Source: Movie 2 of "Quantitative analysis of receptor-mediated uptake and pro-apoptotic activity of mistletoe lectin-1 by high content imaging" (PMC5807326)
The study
The authors add mistletoe lectin-1 (ML1), a plant ribosome-inactivating protein, to cultured mouse tumour cells and use automated live confocal imaging to study its binding, uptake, route inside the cell and effects on viability and caspase activation.

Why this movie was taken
It is the control of the live apoptosis assay, in CT26 mouse colon carcinoma cells; from the caption, these are taken to be cells without ML1. A companion movie shows cells given ML1. Nuclei are labelled with Hoechst 33342 (blue). CellEvent Caspase-3/7 reagent turns green in nuclei when caspases cleave it and its dye binds DNA. Labelled ML1 would be red in treated wells. The grey image is probably transmitted light (not stated). Single panel, 60x, 0–72 h; the methods give one image every 4 h, but the file seems to hold more distinct frames, so the exact interval is unsure. No clock or scale bar is visible in the two frames checked.

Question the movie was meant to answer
Without the toxin, how do cell number, cell appearance and the caspase signal behave over the recording?

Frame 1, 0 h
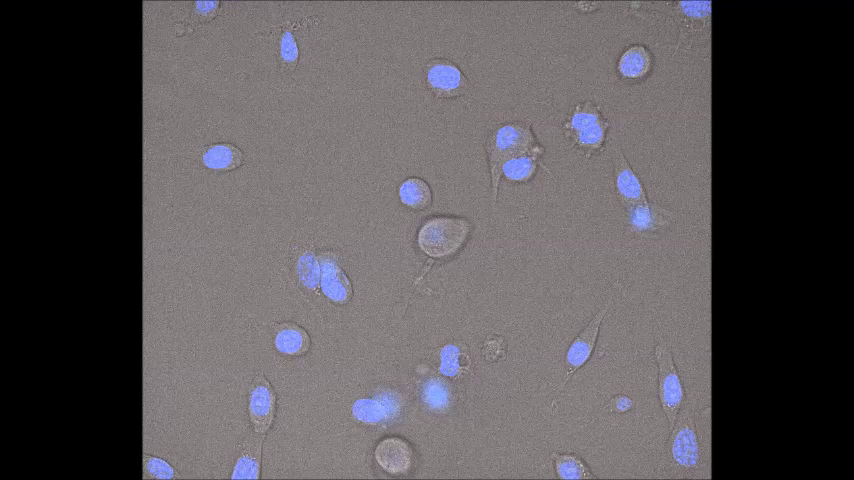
These are CT26 mouse colon carcinoma cells, adherent tumour cells that normally grip the substrate, spread, migrate and divide until they crowd one another. From other work, mistletoe lectin-1 binds galactose-containing cell-surface sugars through its B chain and is taken up, and its A chain then depurinates 28S ribosomal RNA, stopping protein synthesis and driving cells toward apoptosis [PMC12475872]. Here the toxin is presumably absent, so the movie tests what the cells do by themselves under dye and repeated imaging. Hoechst marks DNA. The CellEvent reporter should light up nuclei only where active caspase-3/7 has cut its peptide and freed the dye to bind DNA.

At the start the population is sparse, with roughly two dozen nuclei and much open substrate to grow into. No caspase-3/7 signal is evident. Several cells are spindle-shaped with thin processes, so they have attached and polarised; others are still round, probably incompletely spread after plating. Two large rounded cells, one of them with a leftover process, have clear cytoplasm and only faint Hoechst inside. Mitotic rounding with condensed chromosomes largely out of focus would look like this, as could a damaged cell. The closely paired cells may be recent daughters or simply neighbours. Blurred nuclei, including one between a close pair, probably belong to loosely attached cells above the focal plane. One cell has a blebbed margin around two touching nuclear lobes, as a stressed cell or one just finishing division can, and one nucleus is very small.

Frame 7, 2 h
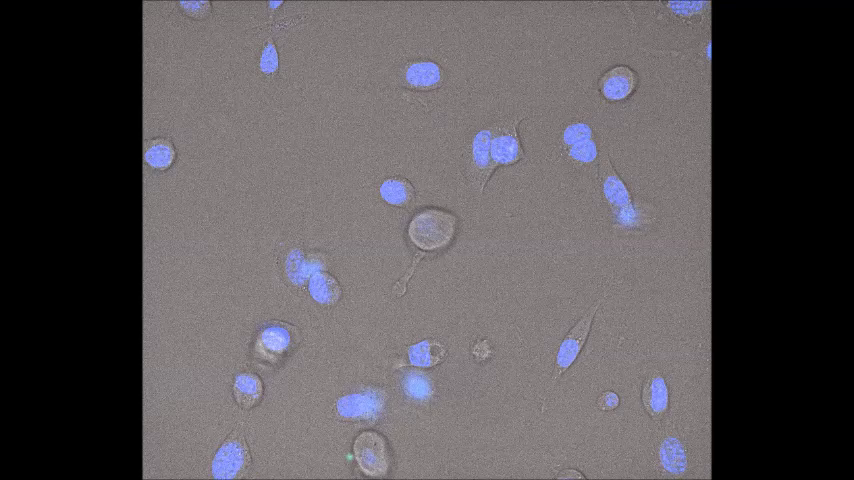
The CT26 cells spend this interval moving and reshaping rather than visibly multiplying or dying. One isolated cell has crossed well over a nuclear length of open substrate relative to its neighbours, more than the shared shift of the field, and the nuclei of one close pair have swung round to lie side by side. Two formerly spindle-shaped cells have shortened and lost their tails, as migrating cells do when actomyosin pulls in the rear, although early rounding for mitosis is also possible.

The blebbed cell now has a smooth, flat margin around two intact, caspase-negative nuclei, so its blebs were reversible. It may be finishing division, when cortical blebbing is common, or simply spreading, but the cleavage itself was not seen.

The two pale, rounded cells stay round; in the lower one a small central Hoechst-stained mass has come into view, consistent with condensed chromosomes. At the left, a bright, out-of-focus round body now lies against a cell that was alone before, probably a floating cell touching down.

The only caspase-reporter-channel signal is a small spot beside the lower rounded cell. It lies outside any nucleus, so it is probably an apoptotic fragment or fluorescent debris, not a cell newly activating caspase-3/7.

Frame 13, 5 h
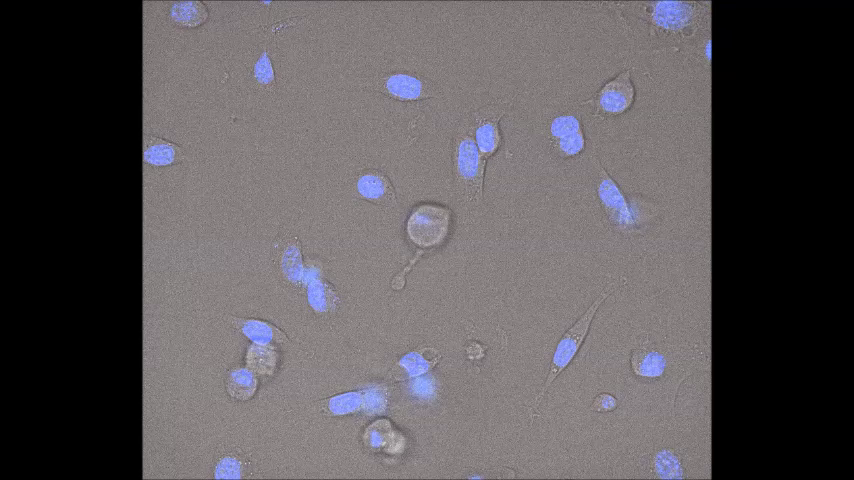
The attached CT26 cells are mostly still spreading and crawling, probably as integrin adhesions mature and actin pushes out new protrusions. Two formerly rounded cells, one near the upper right and one at the left edge, now have pointed margins or processes, so their roundness was probably incomplete spreading rather than approaching mitosis. The central pair's nuclei have slid past each other and elongated, consistent with two cells moving in contact.

The two pale, rounded cells are probably in mitosis. The central one is still a smooth sphere whose faint Hoechst staining has gathered into an off-centre patch, as condensed chromosomes tilted out of focus would. The lower one has become two-lobed, with a compact DNA mass in the lobe that is in focus, which fits cleavage with the second half above the focal plane. No separating chromosomes are resolved in either, so damage and shrinkage remain possible, but neither carries caspase-3/7 signal. The earlier extranuclear reporter spot is gone, which fits drifting debris.

In the left-hand cluster a third, pale round cell now sits between the two that were there at the start, probably a floating cell that has settled and not a daughter, because neither neighbour rounded up with condensed chromosomes in the images available.

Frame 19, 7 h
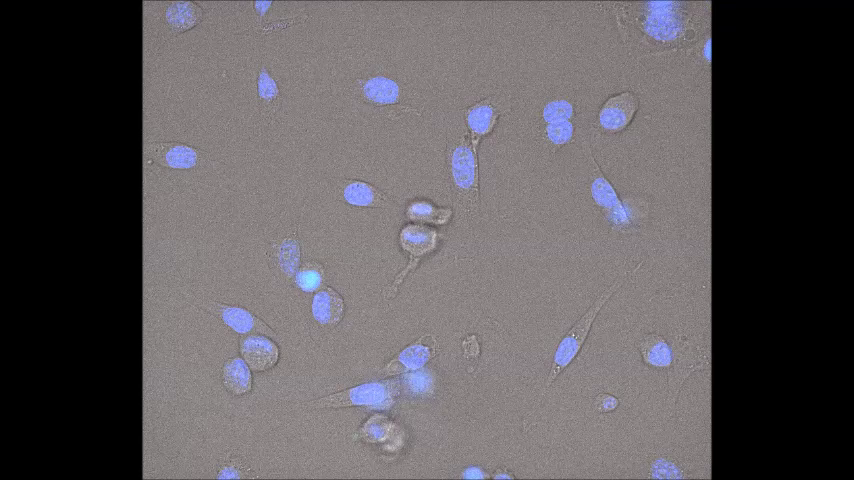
The first clear division of the movie occurs here: the rounded CT26 cell near the centre has split into two, each holding a compact DNA bar parallel to the other, with a cleft between them. This fits late anaphase or telophase, when the spindle has separated the chromatids and an actomyosin ring pinches the cortex. Its long process, now on one daughter, is probably a remnant of interphase attachment. The lower cell remains two-lobed around a compact, reporter-negative DNA mass, with the second lobe still out of focus.

In the left-hand cluster, the newly settled round cell now shows a distinct nucleus in focus, as expected if it is sinking onto the substrate and attaching.

Between two neighbours, a blurred nucleus that was already there and reporter-negative at the start has come into focus as a compact, round body, and its caspase-reporter signal has risen about three- to fourfold, well above other nuclei equally saturated for Hoechst. This is probably the first nuclear caspase-3/7 signal, in a loosely attached cell, although its move into focus contributes and the time of activation is uncertain. Such sporadic death would be background apoptosis without toxin.

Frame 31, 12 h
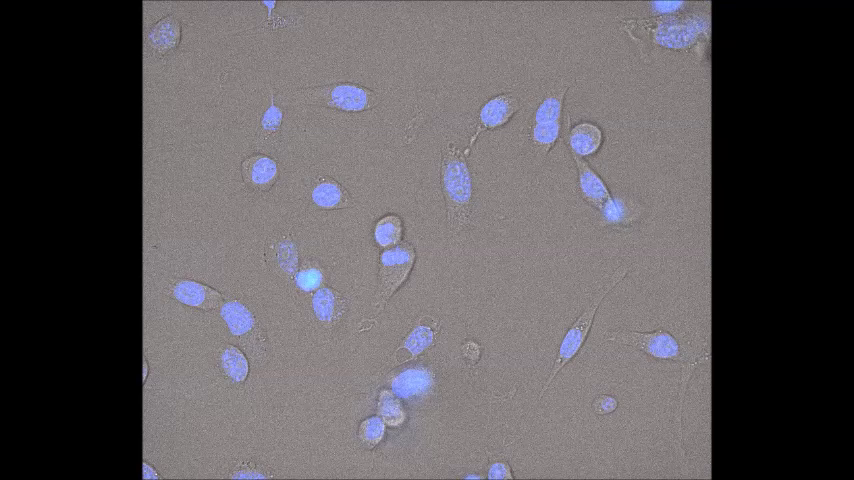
The dividing CT26 cell is completing its exit from mitosis. The daughters' chromatin has gone from narrow bars to broader masses as the chromosomes decondense and, presumably, nuclear envelopes re-form. One daughter is still round with a rounded nucleus; the other spread early, its chromatin still a sharp bar, and its nucleus remains flattened against its sister. In HeLa cells telophase is reached 8–10 minutes after anaphase begins [PMC8776997], so bars that persist over several images suggest that these early images are closer together than their labels say.

The lower two-lobed cell has resolved into two rounded bodies in contact, each with its own nucleus. It was therefore probably a second division, though chromosome separation was not seen and two overlapping cells cannot be excluded.

The left-hand cluster is flattening and loosening, its newly settled cell now spread with an ordinary nucleus. A cell from the left edge has crawled two to three nuclear lengths, so adhesion and motility remain intact.

The reporter-positive nucleus stays compact and signal-positive, which supports real caspase-3/7 activation, yet it has not fragmented. Its neighbours remain negative, so death is still sporadic.

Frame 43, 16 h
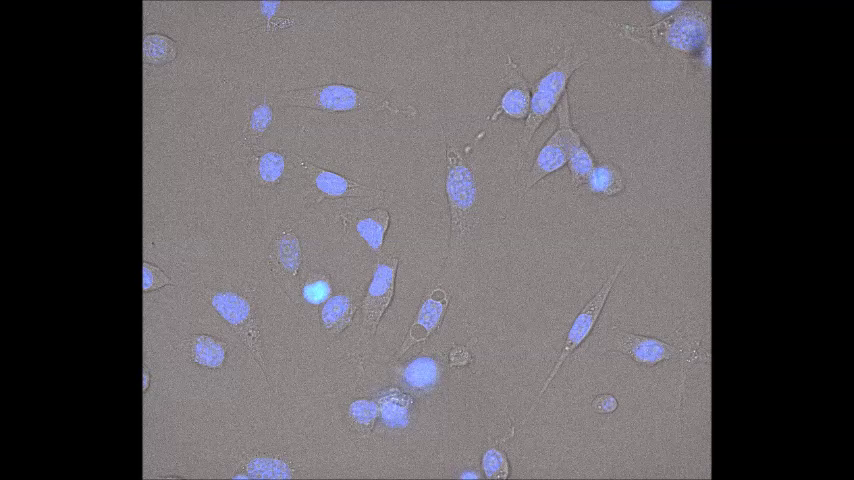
The dividing CT26 cell has finished mitosis and both daughters are re-entering interphase. The chromatin bars have filled out into broad nuclei, presumably as the chromosomes decondense and the nuclei re-expand. The daughters have spread and moved apart, so new adhesions are carrying load. No new mitotic figure is evident.

Elsewhere migration dominates. In the upper-right group a round cell stayed round at first, then spread and extended processes. A nearby cell keeps moving away from its large neighbour, from which it began to part by 7 h; the thin connection between them, already beaded by 12 h, lengthens but still spans the gap. This fits a membrane tether or trailing tail that pearls under tension.

The reporter-positive nucleus dims before ending brighter and compact, favouring continued caspase-3/7 signal, although focus may contribute. It remains unfragmented. A bright nucleus in the upper-right group has a faint reporter-like centre, no stronger than intense Hoechst alone gives here.

One spindle cell keeps large, clear rounded compartments on both sides of an intact, reporter-negative nucleus, probably swollen macropinosomes or endosomes. A lower-cluster cell newly shows a ruffled or blebbed margin, which earlier proved reversible.

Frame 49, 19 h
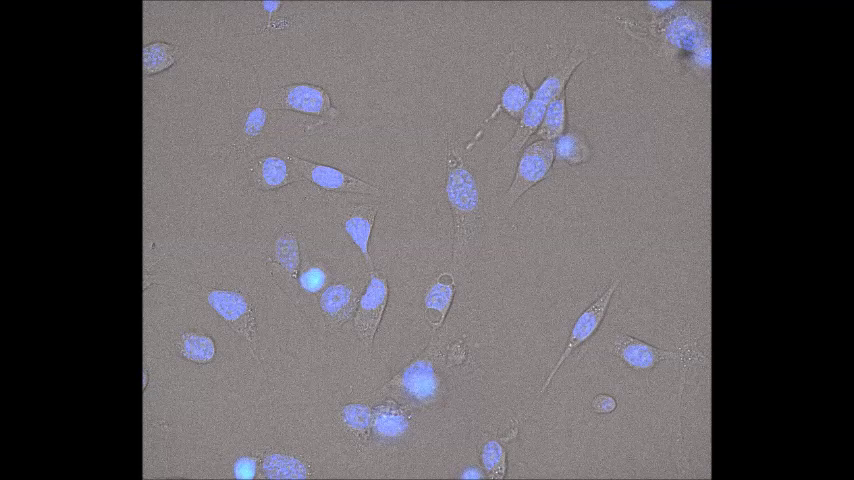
The CT26 cells remain in a migratory phase, with no new mitotic figure. In the upper-right group, one cell has crawled past its neighbour to wedge against the closely paired cells, while an upper-left spindle cell has pulled in its long processes and shifted toward its neighbour, as adhesion turnover and actomyosin contraction would allow. In the central pair, one nucleus tapers toward a thin process now reaching the cell below, so traction is probably deforming it.

A second compact, strongly reporter-positive nucleus is now visible at the bottom edge. It was barely in view before, so when its caspase-3/7 became active is unclear, but its neighbour remains negative. The first positive nucleus is still unfragmented, and the bright upper-right nucleus has not progressed, weakening the case for apoptosis there.

The beaded strand still reaches toward the round cell, so the two cells may remain tethered. The vacuolated cell has shortened but keeps both compartments and a negative nucleus, so vacuolation is not yet linked to apoptosis.

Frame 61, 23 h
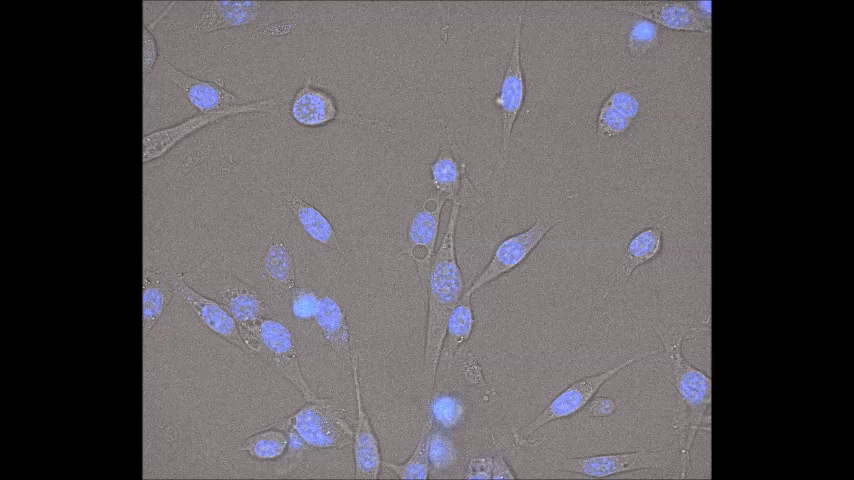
The CT26 population disperses and elongates, with viable cells still exploring open substrate. By 21 h one cell had left the upper-right group and crawled toward its large neighbour. The group is then gone by 23 h, replaced by separate spindle cells with long processes. That last rearrangement is several times larger than any earlier step, yet the field has not changed: a granular body, a pale nucleus with a ring-like nucleolus and the compact bright nucleus all stay close to their places. The companion toxin movie jumps at the same image. The imaging interval therefore probably lengthened here, so the earlier labels stretch a short, closely sampled period, and speeds taken from the labels are unreliable.

Nuclear number has not clearly risen. Two tightly apposed nuclei at the upper right may be recent daughters or one binucleate cell, but no division was seen.

The first reporter-positive nucleus is now blurred but unfragmented, and its reporter signal has fallen to about what intense Hoechst alone gives; it may be lifting off or losing dye. The bottom-edge positive nucleus is no longer visible, perhaps detached or out of view. No convincing new caspase-3/7 activation appears.

A cell with what appear to be the same paired vacuoles has moved while keeping an intact, reporter-negative nucleus, further evidence that vacuolation is compatible with survival.

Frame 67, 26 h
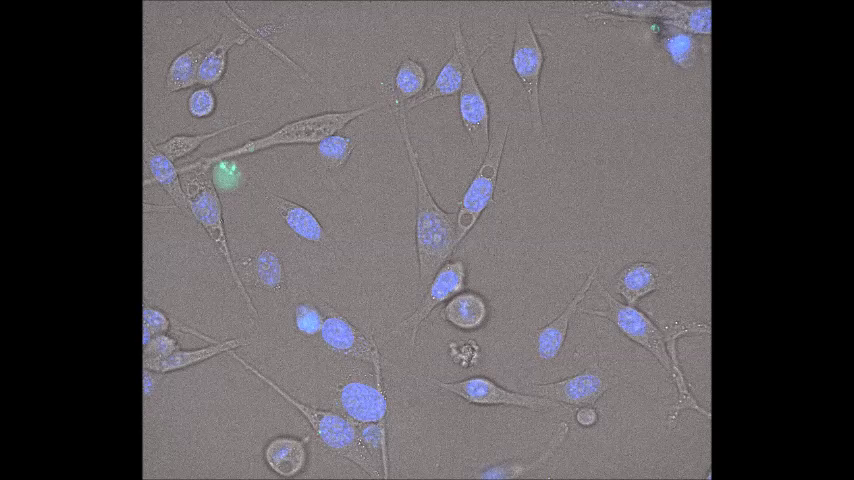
Two CT26 cells have entered mitosis without toxin, so the division cycle is still running under dye and imaging. One beside the central spindle cells and one at the lower left have rounded up, each with Hoechst-stained chromatin condensed into a small irregular mass or bar inside a clear cytoplasm. This fits prometaphase or metaphase; no chromosome separation is visible yet.

Background death continues alongside. A strongly reporter-positive body with brighter lumps and little Hoechst has appeared by the left-hand cells, probably a dying, loosely attached cell or its remains, which may have drifted in. The first compact nucleus looks slightly lobed but its reporter signal stays at the level of intense Hoechst alone. Having carried clear signal through 21 h, it has probably lost dye or risen out of focus; it does not show progressive fragmentation. The two blurred bright nuclei at the bottom have gone, perhaps through detachment.

The paired-vacuole cell has elongated with both compartments intact, and a left-hand cell also shows vacuoles around a reporter-negative nucleus.

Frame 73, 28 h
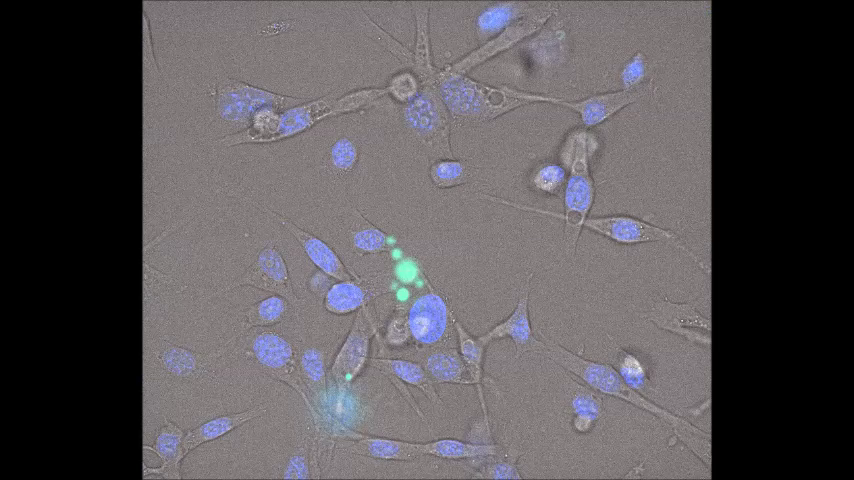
A CT26 cell has probably died by apoptosis among healthy neighbours. Beside the very large nucleus lies a cluster of smooth, strongly caspase-reporter-positive spheres of graded size, as expected when a dying cell breaks into apoptotic bodies. The intact parent cell was not seen here, so the fragments may have drifted in. Just below, a large blurred body carries both Hoechst and reporter signal, probably another dying cell lifted above the focal plane. Adjacent nuclei remain intact and negative, so the signal still marks individual deaths.

The survivors are spread and form long, contacting processes, with only a small change in nuclear number. The left-hand cell with a ring-like nucleolus and a granular strand near the upper edge are still in place, so this is the same field; the other cells have moved too far between widely spaced images to be matched. Both mitotic cells are gone from view, their outcome unknown, and the compact formerly reporter-positive nucleus is no longer present. A cell with paired vacuoles persists at the right, its nucleus reporter-negative, if it is the same one. Several shrunken, rounded cells lack reporter signal and may be poorly attached or deteriorating.

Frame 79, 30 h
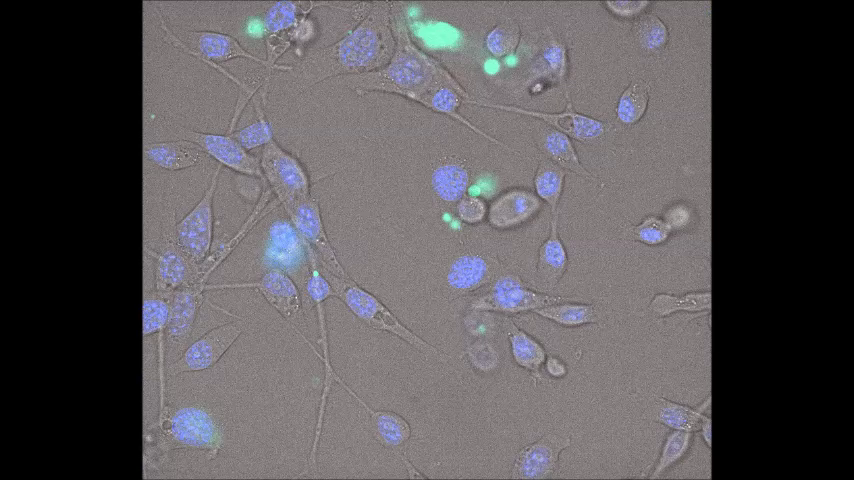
Background apoptosis leaves more debris in view while most CT26 cells stay attached and survive. Strongly caspase-reporter-positive spheres, and one large mass, now lie at several sites in the upper half and centre, mostly beside cells whose nuclei remain intact and negative. These are probably apoptotic bodies from several deaths. Because cleaved dye stays on DNA, they record past caspase-3/7 activity and may have accumulated or drifted in. A blurred double body beside the spindle-cell chain combines Hoechst with weaker reporter signal, so it is probably another dying cell above the focal plane. At the lower left, signal at the edge of a large nucleus could be early activation or an overlying fragment.

One swollen, smooth-edged central cell holds a small, compact, reporter-negative Hoechst mass. Mitosis is likely, though caspase-independent nuclear shrinkage is possible.

Spread cells form long, contacting chains, and nuclear number is at most slightly higher. Individual cells again cannot be matched confidently, so neither proliferation nor a rising death rate can be measured across these frames.

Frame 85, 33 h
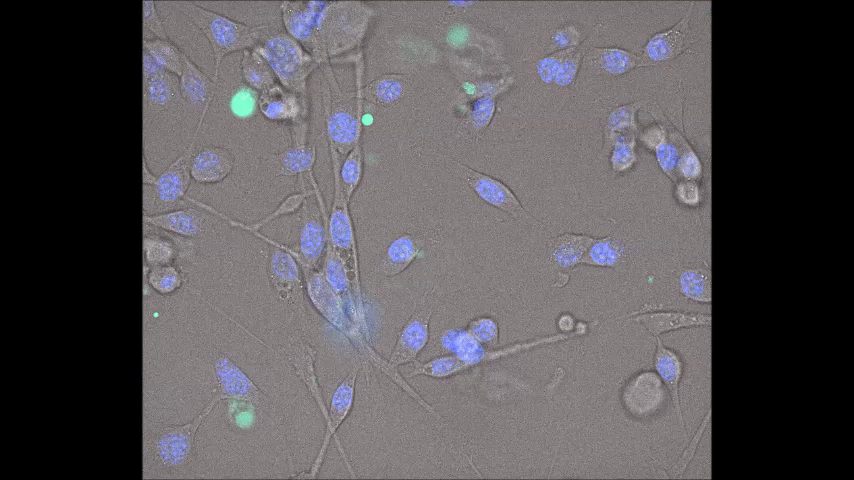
The CT26 cells are probably still multiplying without toxin. Somewhat more nuclei are in view, and several lie in close pairs, especially on the right, as recent daughters would. No mitotic figure or separating chromosomes are visible, so immigration, chance contact or binucleate cells could also explain the pairs. The left-hand chain now runs as aligned, elongated cells with long processes, presumably guided by contact and tension along one another. Prominent vacuoles lie beside intact, reporter-negative nuclei there, again compatible with survival.

Background death continues but does not build up in this field. The large reporter-positive mass and several sphere clusters are gone, leaving scattered spheres and blurred patches, probably old apoptotic debris that drifts. At the lower left, a reporter-positive body lies beside an intact, negative nucleus; if this is the 30 h cell, the signal was an overlying fragment. A large, smooth round body without evident Hoechst at the lower right may be a dead, swollen cell. The swollen, possibly mitotic cell cannot be traced.

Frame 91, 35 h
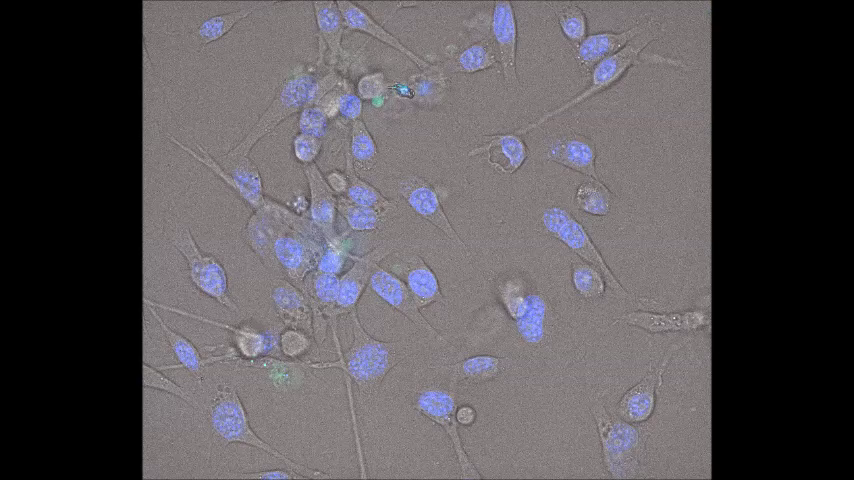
The CT26 cells are rearranging rather than multiplying: nuclear number is about unchanged, so the apparent increase at 33 h has not continued, and no clear mitotic figure is visible. The straight left-hand chains have given way to a crowded cluster with overlapping nuclei and out-of-focus material, probably cells piling onto one another. Around it, survivors stay spindle-shaped with long processes. A granular, elongated body without visible Hoechst at the right edge has barely moved, so this is probably still the same field and many cells have crawled, though most cannot be matched individually.

Right of centre, one cell contains a large clear vacuole that appears to press its nucleus into a crescent. The nucleus is reporter-negative, so this is probably swollen endocytic compartments or an engulfed body rather than apoptosis.

The bright caspase-positive spheres are gone, leaving small patches and a speckled mass beside intact, negative nuclei. Old apoptotic debris has probably drifted away, and no clear new nuclear activation is seen.

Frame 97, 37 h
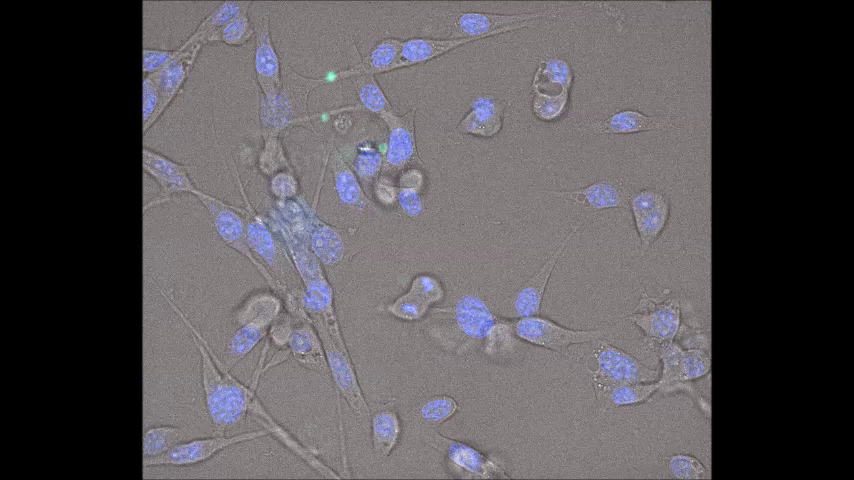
A CT26 cell is dividing, the second clear chromosome separation in this movie, so at least some untreated cells still complete anaphase well into the recording. Near the centre, a dumbbell-shaped cell holds two compact, bright Hoechst masses at opposite ends of a narrowing waist. This fits telophase, with an actomyosin ring furrowing the cortex; abscission is not visible. Total nuclear number is similar or slightly higher.

At the upper right, a cell with a large vacuole has Hoechst-stained nuclei on both sides of it. If it is the crescent-nucleus cell, a cell-in-cell structure or binucleate cell becomes plausible, but two apposed cells would look similar.

Caspase signal is confined to a few small extranuclear spheres, some along cell processes, probably old apoptotic fragments stuck to survivors. Rounded bodies with little Hoechst remain reporter-negative, so caspase-independent death is possible. Most other cells cannot be traced.

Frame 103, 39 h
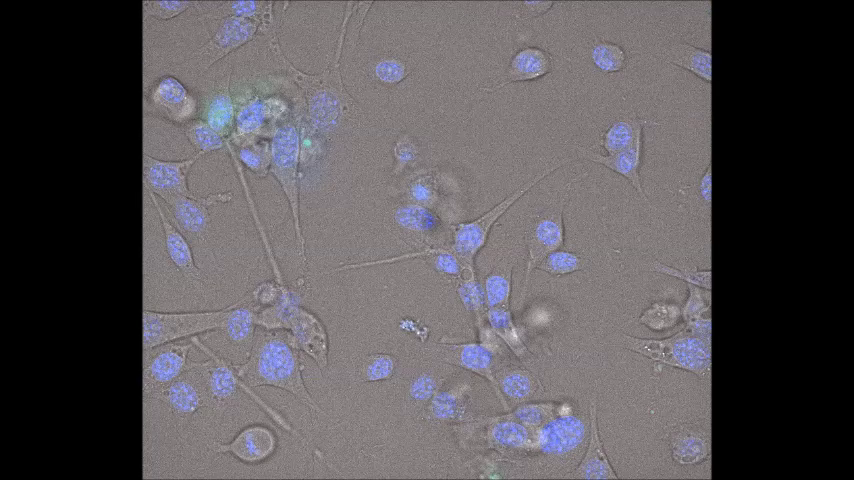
Another CT26 cell has entered mitosis, strengthening the case that the untreated population is still cycling. At the lower left, a rounded cell holds a narrow, irregular Hoechst-stained bar across clear cytoplasm, consistent with chromosomes aligned at metaphase. Its short tail is probably leftover interphase attachment. The earlier telophase cell cannot be traced, so its abscission is unconfirmed. Nuclear number is similar or slightly higher, and almost no cells can be matched. The toxin-treated companion field stays in register through the same image steps, so cells crawling far between widely spaced images are the likelier reason than a moved field; division rate still cannot be measured.

Most cells remain spread, many with long processes. In the upper-left cluster, diffuse caspase-reporter signal overlaps one intact nucleus but also spills beyond it. This could be early caspase-3/7 activation, though out-of-focus apoptotic material lying above is more likely. A discrete sphere nearby and a patch at the bottom edge look like old fragments. Near the centre, a compact, bright nucleus in a blurred, granular cell may be condensing toward death, but it shows no convincing reporter signal.

